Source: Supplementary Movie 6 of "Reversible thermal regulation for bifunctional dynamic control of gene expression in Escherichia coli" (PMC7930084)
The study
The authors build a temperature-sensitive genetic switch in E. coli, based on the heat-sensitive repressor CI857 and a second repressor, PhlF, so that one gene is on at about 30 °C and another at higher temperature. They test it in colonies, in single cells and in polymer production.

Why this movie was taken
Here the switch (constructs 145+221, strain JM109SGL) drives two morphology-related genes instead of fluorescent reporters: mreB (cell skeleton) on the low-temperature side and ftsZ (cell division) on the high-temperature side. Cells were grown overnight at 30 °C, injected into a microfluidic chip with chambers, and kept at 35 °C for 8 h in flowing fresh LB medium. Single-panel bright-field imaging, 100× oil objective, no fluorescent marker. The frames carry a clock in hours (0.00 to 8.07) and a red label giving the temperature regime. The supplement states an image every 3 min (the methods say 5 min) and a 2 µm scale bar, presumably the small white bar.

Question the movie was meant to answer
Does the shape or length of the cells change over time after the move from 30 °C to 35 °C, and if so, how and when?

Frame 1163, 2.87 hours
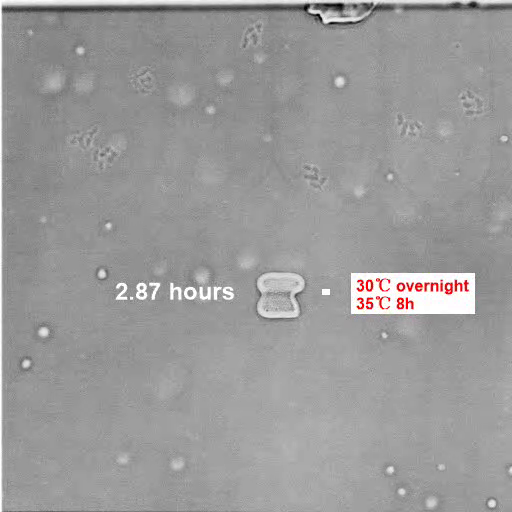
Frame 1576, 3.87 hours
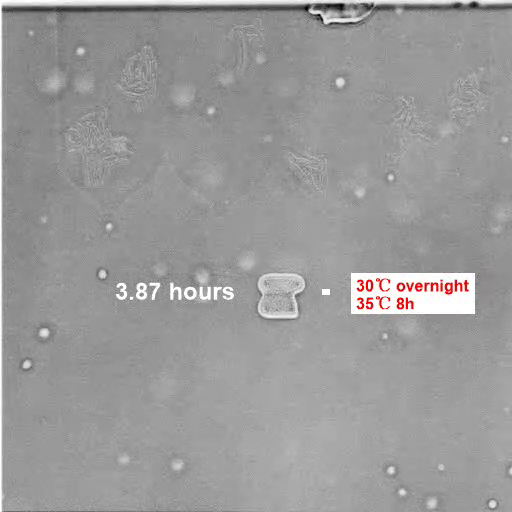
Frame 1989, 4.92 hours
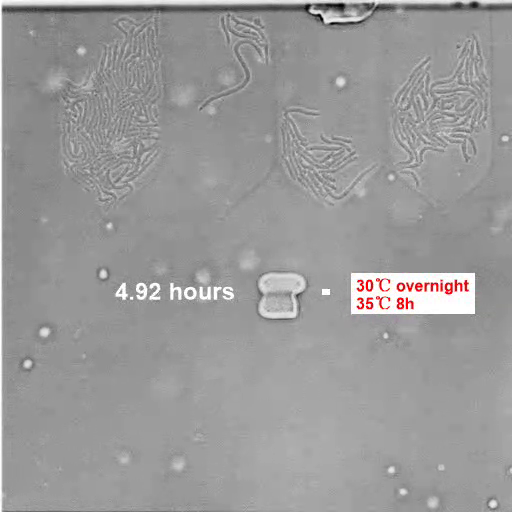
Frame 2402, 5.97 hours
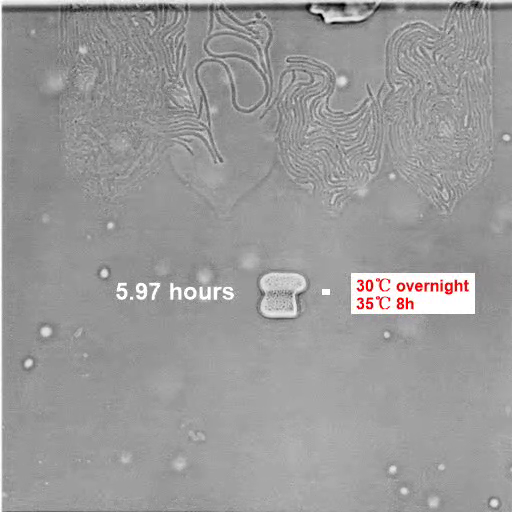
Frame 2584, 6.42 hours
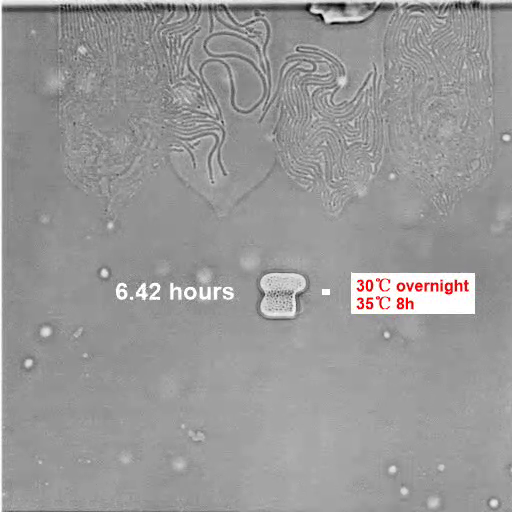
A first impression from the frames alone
One branch of a small colony becomes an extreme filament while neighbours stay shorter. Seen: a long outline extends from this colony at about 3.7–4.4 h, becomes an S by 4.9 h and loops by 5.97 h, while nearby cells in the group are much shorter. Inference: if they are siblings, they share the founder and the environment, so the difference points to a stochastic or unequally inherited state. Candidates are variable FtsZ or MreB dose near the switching temperature, plasmid copy number, or SOS induction. It would mean that an intermediate temperature produces a mixture of division states rather than one graded length.

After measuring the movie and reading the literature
One bacterium becomes a 100-micron looping filament
After warming to 35 °C, one cell in a small engineered E. coli colony grew into a looping filament about 100 µm long while visible neighbours were shorter, stalled or leaving the chamber; it is one example from the long tail of cell lengths that the paper already plots.

What cannot be tested comes first. There is no marker for FtsZ, MreB, plasmid number, SOS or septa, and the pedigree is unresolved between about 3.3 and 4.4 h because focus reverses. The cause of this filament is therefore untested.

The filament itself is real: one outline, in the one colony followed. A single visible founder in the second chamber becomes two and then four units by about 2.5 h. A likely precursor is 6 µm at 3.3 h. The filament is 11 µm at 4.1 h, 37 µm at 4.95 h, 80 µm at 5.5 h and 101 µm at 5.97 h. In 3 of 3 frames from 4.8 to 5.1 h its core has no interior gap, while the same test finds 3 gaps in a segmented chain in Movie 7. Later frames do show dips in 5 of 5. One stays at a fixed image position on an old bright spot near the end, and most others lie at my tracing waypoints, but thin septa are not excluded.

At 4.95 h, 4 of 4 visible neighbours (5-13 µm) and 18 of 18 hand-picked cells in chambers 3 and 4 (median 9.4, maximum 20.7 µm) are shorter. The contrast is less clean than first described: one neighbour is a swollen non-growing body, one fades, and others leave through the mouth. Another outline reaches about 37 µm by 6 h, with breaks.

A shared founder is likely but inferred. Frames 1585-1699 could show a division at about 4 h separating the filament from a sibling, or two cells sliding apart. The first reader's wider claim, a mixture of states rather than a graded length, was not tested; the lengths are too few, and the authors call them log-normal.

The filament stops at 100 µm at about 6 h because the whole field becomes nearly still; Movie 7 continues.

Very long filaments beside short cells appear in 2 of 4 other movies opened, 5 and 7, and not in the sampled frames of 4 and 8. Fig. 4d plots the spread at 5 h, with a median near 9 µm and a tail to about 130 µm. I found nothing near 130 µm at 5 h in this field, though chamber 1 was untraceable.

Mixed dividing and filamenting cells at intermediate FtsZ are known for knockdown (PMC5171832; PMC6133276). What remains is one striking example under over-expression.

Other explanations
1. Several cells end to end: about 0.1. Against: 0 interior dips in 3 of 3 frames at 4.8-5.1 h with a working control, smooth bending. For: dips in 5 of 5 later frames, mostly explained by a bright spot and waypoints but not all; thin septa are invisible without a stain.
2. Another founder: about 0.05. No second founder seen in the chamber in frame 1; cells from chamber 1 reach chamber 2 only from about 5.3 h. The 3.3-4.4 h gap prevents exclusion.
3. Contrast exaggerated by losses: about 0.3 as a contribution, overlapping with the main explanation. Neighbours stall, fade or leave through the mouth, and crowding hides ends elsewhere.
4. Open space favours long cells: unlikely as sole cause; chamber 3 also has a free front and its longest traced cells are about 21 µm at 4.95 h. Growth rates were not compared.
5. SOS/SulA block: about 0.1, untestable here.

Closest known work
Nearest: PMC5171832 (opened by passages), tCRISPRi: at weak ftsZ repression the mean size rises because a subpopulation filaments, not because all cells lengthen evenly. Same: partly disturbed FtsZ gives dividing and filamenting cells together. Different: knockdown, not over-expression; no sibling tracking in passages read.
PMC6133276 (opened by passages): ftsZ CRISPRi in microfluidic traps; exponential filament growth, broad lengths, coexisting subpopulations at low induction, plasmid copy number suggested. Different: knockdown.
PMC5061873 (opened by passages): FtsZ-deprived filaments and recovery; no matching sibling comparison in passages read.
PMC9233674 (abstract only): uropathogenic E. coli filaments growing by more than 100 µm while others do not survive; different trigger.
Left as new: only one example under ftsZ over-expression, watched within a colony from one likely founder.

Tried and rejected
Septum test before 4.8 h: unusable because focus reverses. Continuous lineage tracking through 3.3-4.4 h with local contrast normalisation: suggestive, not decisive. Septum test in late frames: dips present but mixed with a bright spot and tracing waypoints; the 8.06 h repeat trace failed. Growth-rate comparison with chamber 3 filaments: viewed at 5.07-5.30 h but too crowded to trace both ends reliably, so not reported. Reading the plateau after 6 h as this filament's own limit: rejected; image change per 0.24 h falls in all four chambers at about 6.0-6.2 h (chamber 4 from 0.89 to 0.29, near the empty background 0.26; chamber 3 has a later bump to 0.70), while Movie 7 stays at 0.57-0.84. Cause of the stop is unknown.

